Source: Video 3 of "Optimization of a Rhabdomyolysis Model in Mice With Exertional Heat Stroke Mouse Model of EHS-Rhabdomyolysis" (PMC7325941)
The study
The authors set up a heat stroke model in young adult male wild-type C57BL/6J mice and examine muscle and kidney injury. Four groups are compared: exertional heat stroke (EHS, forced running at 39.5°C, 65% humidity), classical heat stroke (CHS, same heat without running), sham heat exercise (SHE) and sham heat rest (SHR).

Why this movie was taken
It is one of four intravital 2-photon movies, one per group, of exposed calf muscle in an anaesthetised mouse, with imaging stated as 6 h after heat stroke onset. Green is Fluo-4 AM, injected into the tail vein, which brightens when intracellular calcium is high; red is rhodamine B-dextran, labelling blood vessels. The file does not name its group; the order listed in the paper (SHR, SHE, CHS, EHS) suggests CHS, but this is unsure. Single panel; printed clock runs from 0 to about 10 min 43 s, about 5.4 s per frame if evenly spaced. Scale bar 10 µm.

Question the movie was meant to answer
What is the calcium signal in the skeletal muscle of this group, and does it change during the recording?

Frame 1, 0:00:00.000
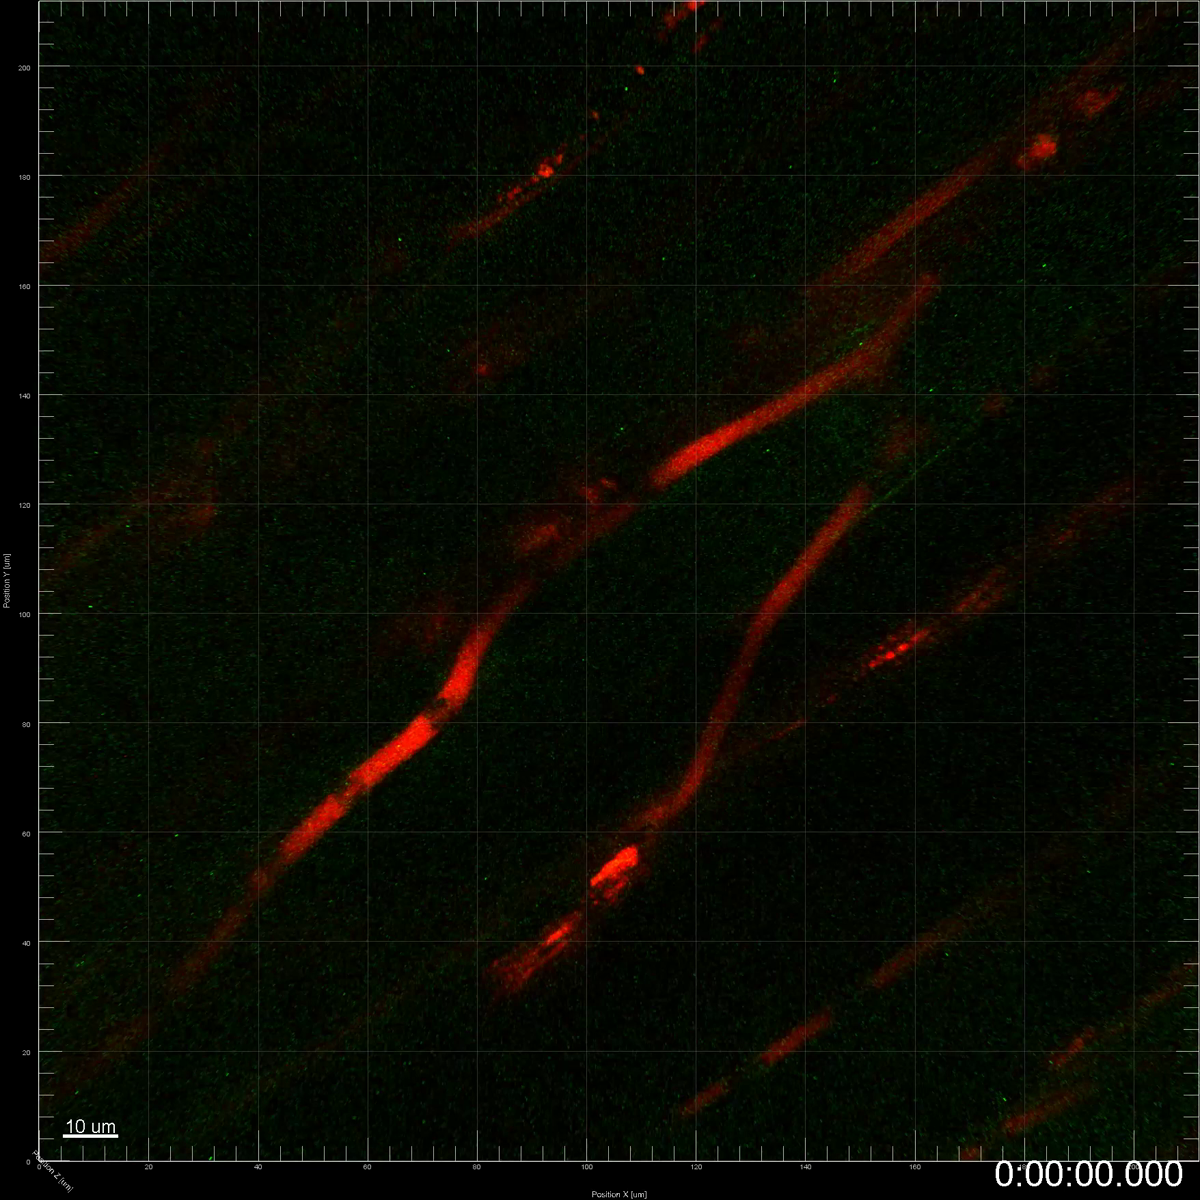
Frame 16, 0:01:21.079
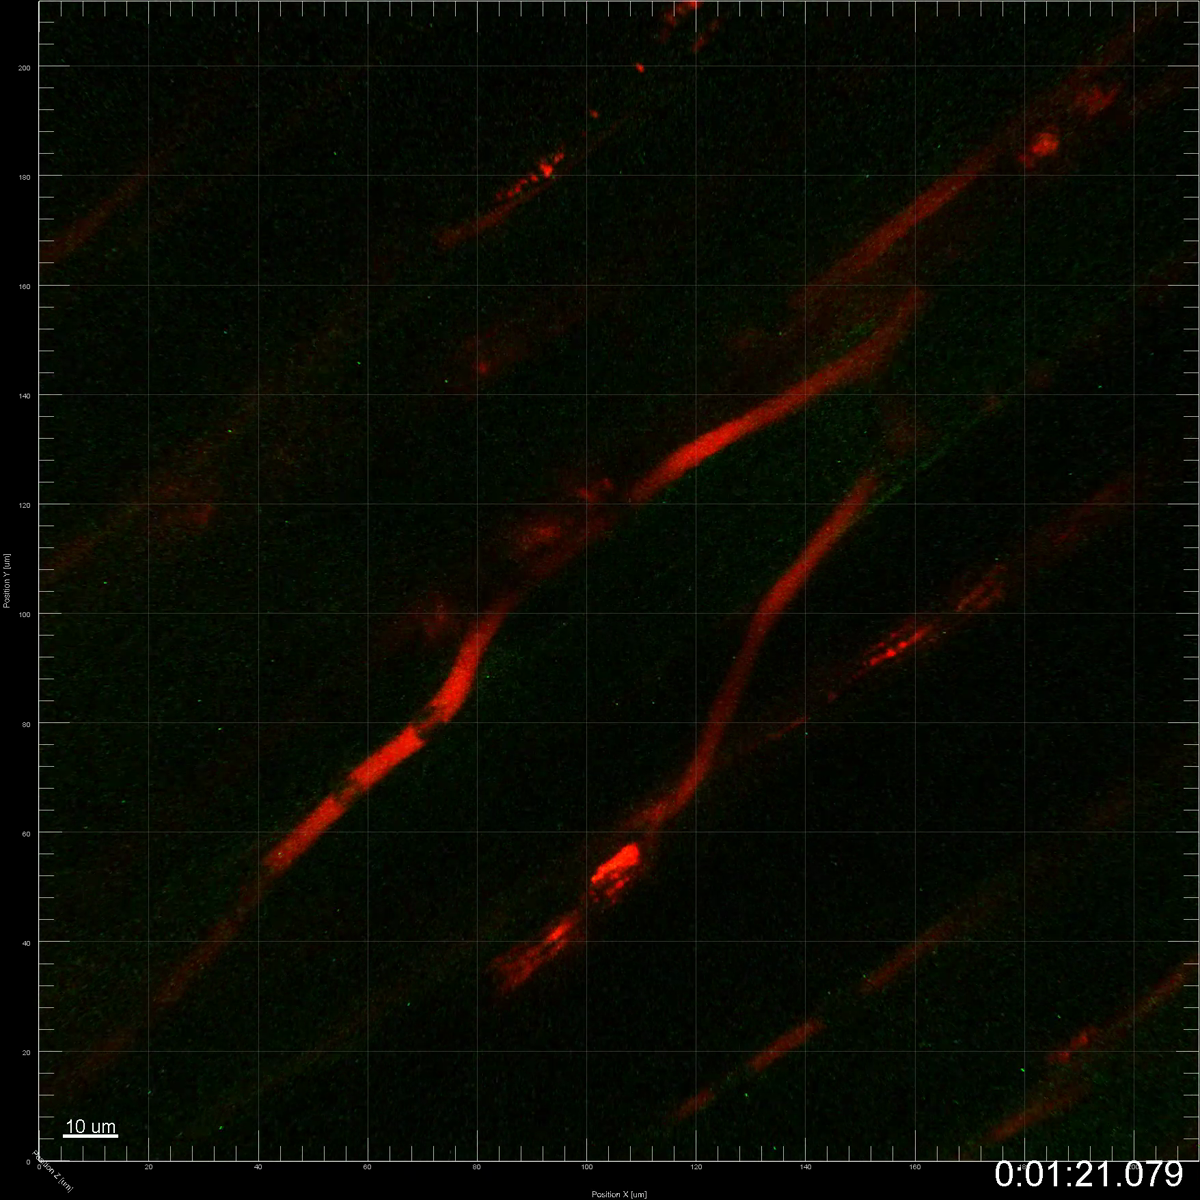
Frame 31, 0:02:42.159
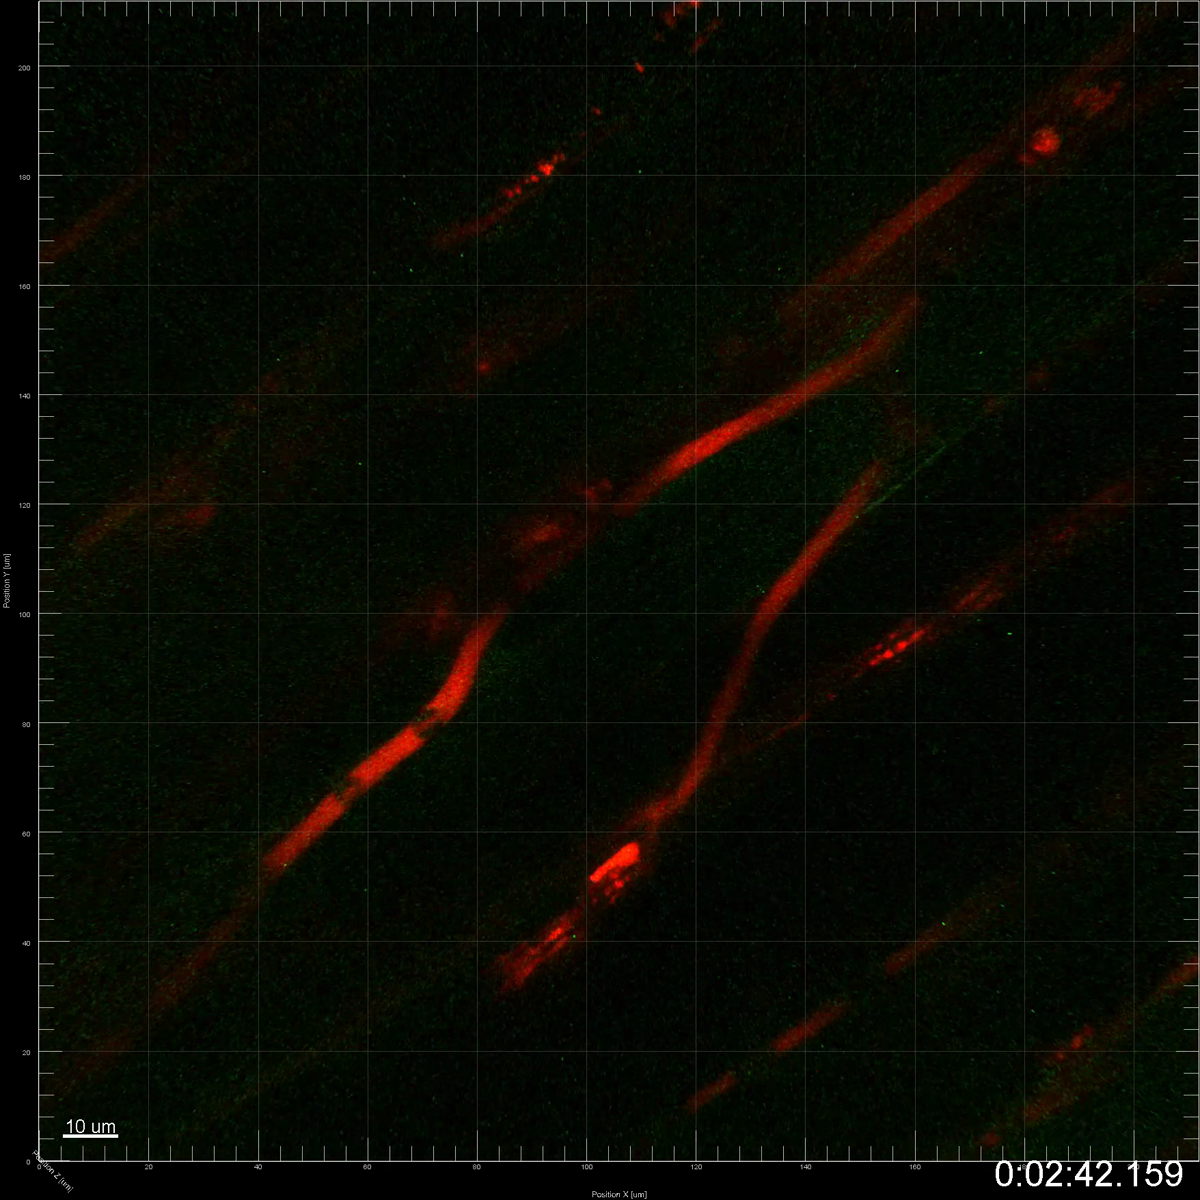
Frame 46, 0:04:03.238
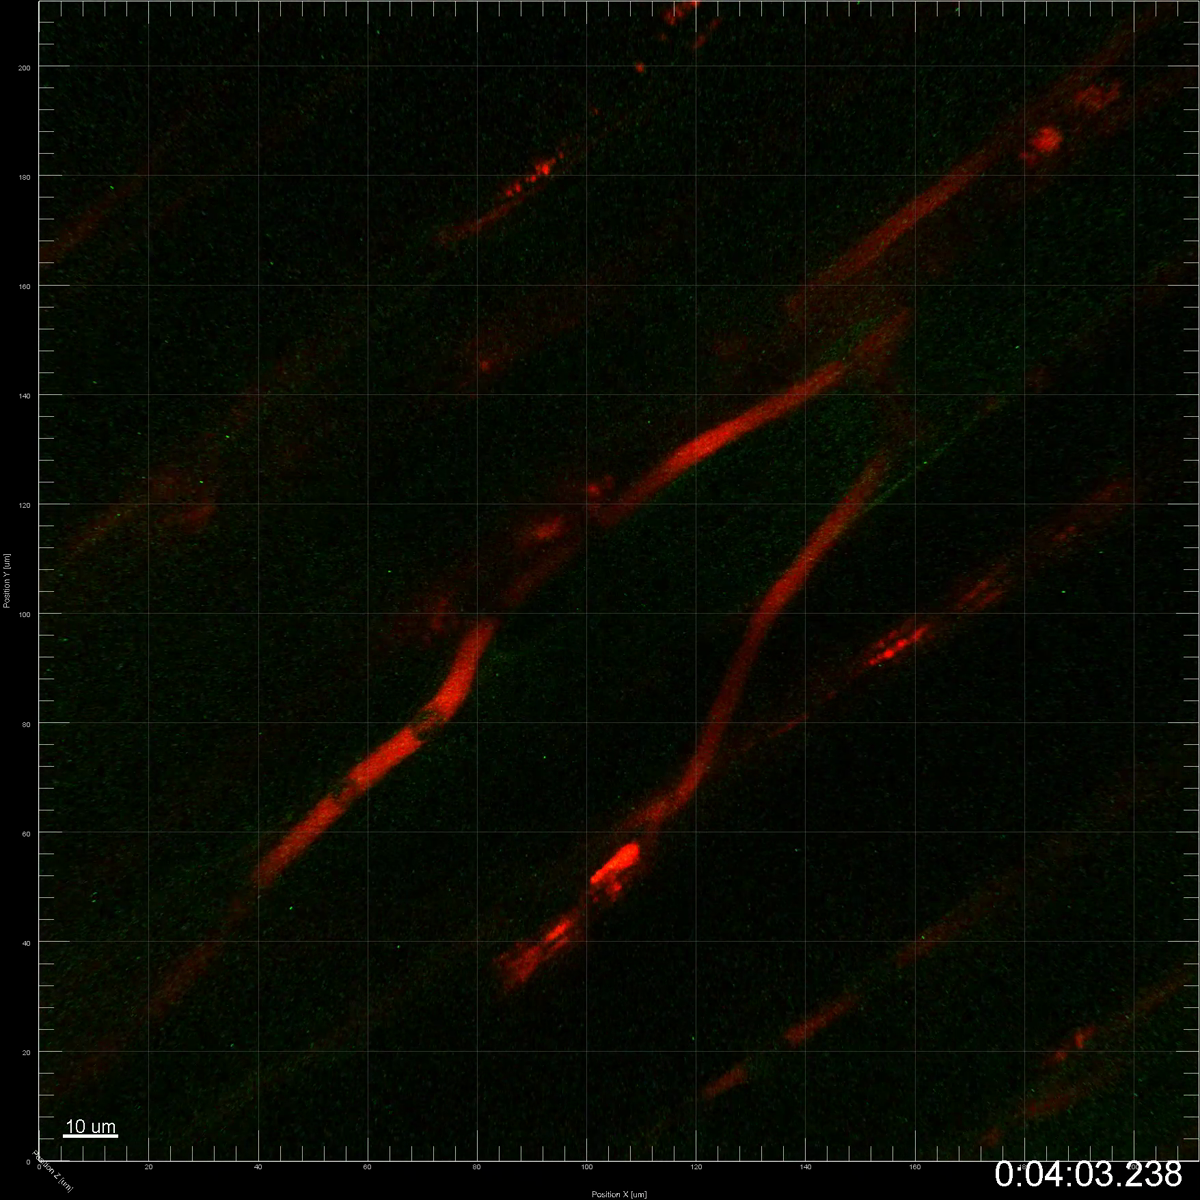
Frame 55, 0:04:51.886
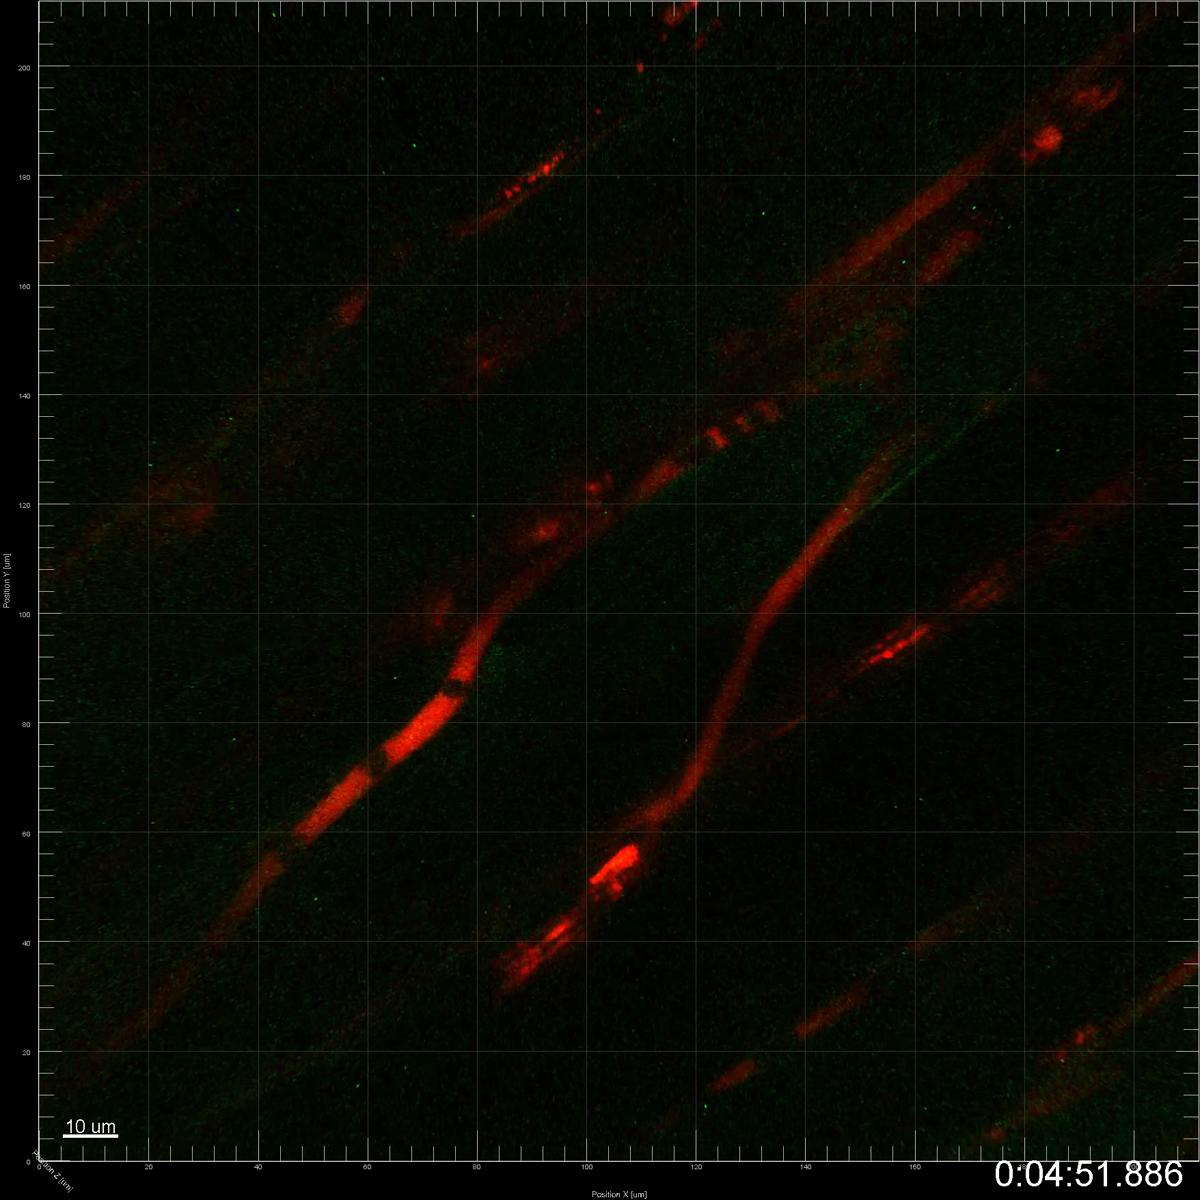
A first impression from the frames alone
Blood creeps for minutes, accelerates on its own, then jams and lurches: delayed-yield behaviour of a capillary blood column. The frames show plasma boundaries creeping a few micrometres away from the fork over four minutes, then moving 5-11 µm, 8-13 µm and 18-20 µm in rapid succession around frames 53-55. The train then runs at roughly 2-6 µm/s, decays by frame 66, slips about 5 µm at frame 73 and lurches at frames 81-84. Granules and walls stay put, so blood moves and not tissue. Usual muscle capillary flow is far faster (established). Inference: slow creep followed by runaway acceleration resembles a column with a yield stress, such as adherent or aggregated red cells, more than a fixed clot. A slowly rising pressure difference could give the same record.

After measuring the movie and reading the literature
Stuck blood cells in one muscle capillary
In one nearly stagnant mouse-muscle capillary, two blood cells stayed almost fixed for about four minutes while the plasma gap before them shrank and the gap after them grew, and then the train sped up within seconds, surged, stopped and surged again.

The cause of this stop-and-go cannot be settled here: pressure, arteriole width and cell identity were not recorded, and there is one breakout in one capillary of one animal.

The first reader's description of the movement holds. A straightened-vessel kymograph shows blood creeping for four minutes, accelerating around frame 50, surging, nearly stopping by frame 66, slipping at 73 and surging again at 82-84. Granules do not jump at these moments, so blood moves and not tissue. Speeds after frame 55 are insecure, because cells move during the slow scan and appear as torn stripes.

What is new is that the creeping train is not rigid. In frames 6-46 both upstream bands advance 8-9 µm, but 2 of 2 isolated cells at and past the bend advance only about 1-2 µm, close to the slow tissue drift. The plasma gap ahead of them shrinks from about 28 to 21 µm and the gap beyond grows from 14 to 20 µm (cells visible). Plasma leaking past held cells is the simplest reading, but the lengths do not fully balance, since the gap between the two cells also loses 2 µm. Around frames 48-50 the first cell and both upstream bands speed up together; the second cell moves too, but its onset could not be fitted.

Threshold-like release is therefore plausible, but at single cells, not in an aggregated column. The order of events does not prove cause. Creep was nearly steady beforehand in three of four edges; the fourth sped up significantly, if slightly, as a rising pressure would produce.

Pressure is almost as likely as the main driver. The whole field is nearly stagnant, and a separate capillary speeds up from about frame 37 and jumps at 56-57. Yet it also reverses at 10 and jumps at 91 and 109 alone, and does not share the slips at 73 and 82. Changing pressure acting on held cells fits everything. A hidden plug remains possible.

None of the three other movies shows it. Vessels sampled in Videos 1 and 2 refresh every frame, but one field per group cannot make this a heat-stroke effect, and suction and pentobarbital were used.

The paper analyses only calcium; its Fig. 5 CHS panel is a still with broken red segments. Spontaneous stall and restart is known in brain capillaries, stopped capillaries in muscle, and leaky cell plugs in models. I call it a new case of a known kind. Labelled leukocytes, line scans and upstream pressure records would decide it.

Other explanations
1) Regional pressure change (arteriole, anaesthesia, shock, or the suction cup) as the main driver: about 0.4. For: near-stasis across the field; lower capillary breaks out at 56-57, near the central one; slight pre-breakout speeding; suction and dripping saline in Methods. Against: lower capillary reverses at 10-11 and jumps at 91 and 109 with no central event; central slips at 73 and 82 with no lower event; smoothed speeds correlate 0.26 (frames 6-50) and -0.08 (6-41); it does not alone explain why C and D stay put while A and B move. It can be true together with cell holding.
2) Plug out of view (leukocyte, platelet, packed cells) releases and re-forms: about 0.12 as sole cause. For: a long dark column enters at frame 59 as flow decays. Leukocytes and platelets are unlabelled. It leaves the gap changes unexplained.
3) Fluid crossing the wall in opposite directions in B-C and D-E: about 0.05. The imbalance in lengths means some wall exchange, side-branch loss or tracking error is not excluded.
4) Drift, focus, bleaching, repeated frames: rejected as main cause; drift does limit how fixed C and D can be called, and raster sampling limits fast-phase speeds.
5) Fixed widening at the bend: disfavoured; measured widths 3-4.5 µm, with single 4.9 and 2.7 µm readings in dim or cell-filled places, and the C/A speed ratio changes at release.

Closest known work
Nearest opened: PMC10495839 (passages), two-photon brain capillary stalls with stationary cell shadows and spontaneous resumption, most under 8 s; fewer stalls around arterial dilations. Left as new: muscle, minutes-long micrometre creep, and unequal gap changes around two fixed cells.
PMC8087980 (opened, passages): resting rat spinotrapezius, about 85% of capillaries with continuous flow; impeded or stopped for 10 s or more counted non-flowing. Same: stopped muscle capillaries. Differs: no restart mechanics.
PMC4641192 (opened, passages): model and electron microscopy; cells plug capillaries and plasma and cell speeds differ with the wall gap. Same physics, self-described hypothesis; no in vivo stuck cells or release.
PMC13334891 (opened, passages): review of stalling, including adherent red cells and leukocytes.
PMC3224481 and PMC7931804: search listings only (sepsis stopped/intermittent flow; negative interstitial pressure after haemorrhage).
PMC6501506: tried, not available.

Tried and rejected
Tissue twitch as trigger: no large granule step at any lurch. Band trackers that lost or swapped bands (a check crashed; a check jumped between edges of C and D; wide-window correlation in a check locked on wrong bands): replaced by local edge tracking. Hinge fits for D and E missed the breakout, so no onset is claimed. Whole-vessel correlation between movies mixes static and moving vessels and is not used. Green change at breakout: none. Single shared pressure course: poor speed correlation, not a strong test. Not run: the fixed-cell analysis in the two later arrests.

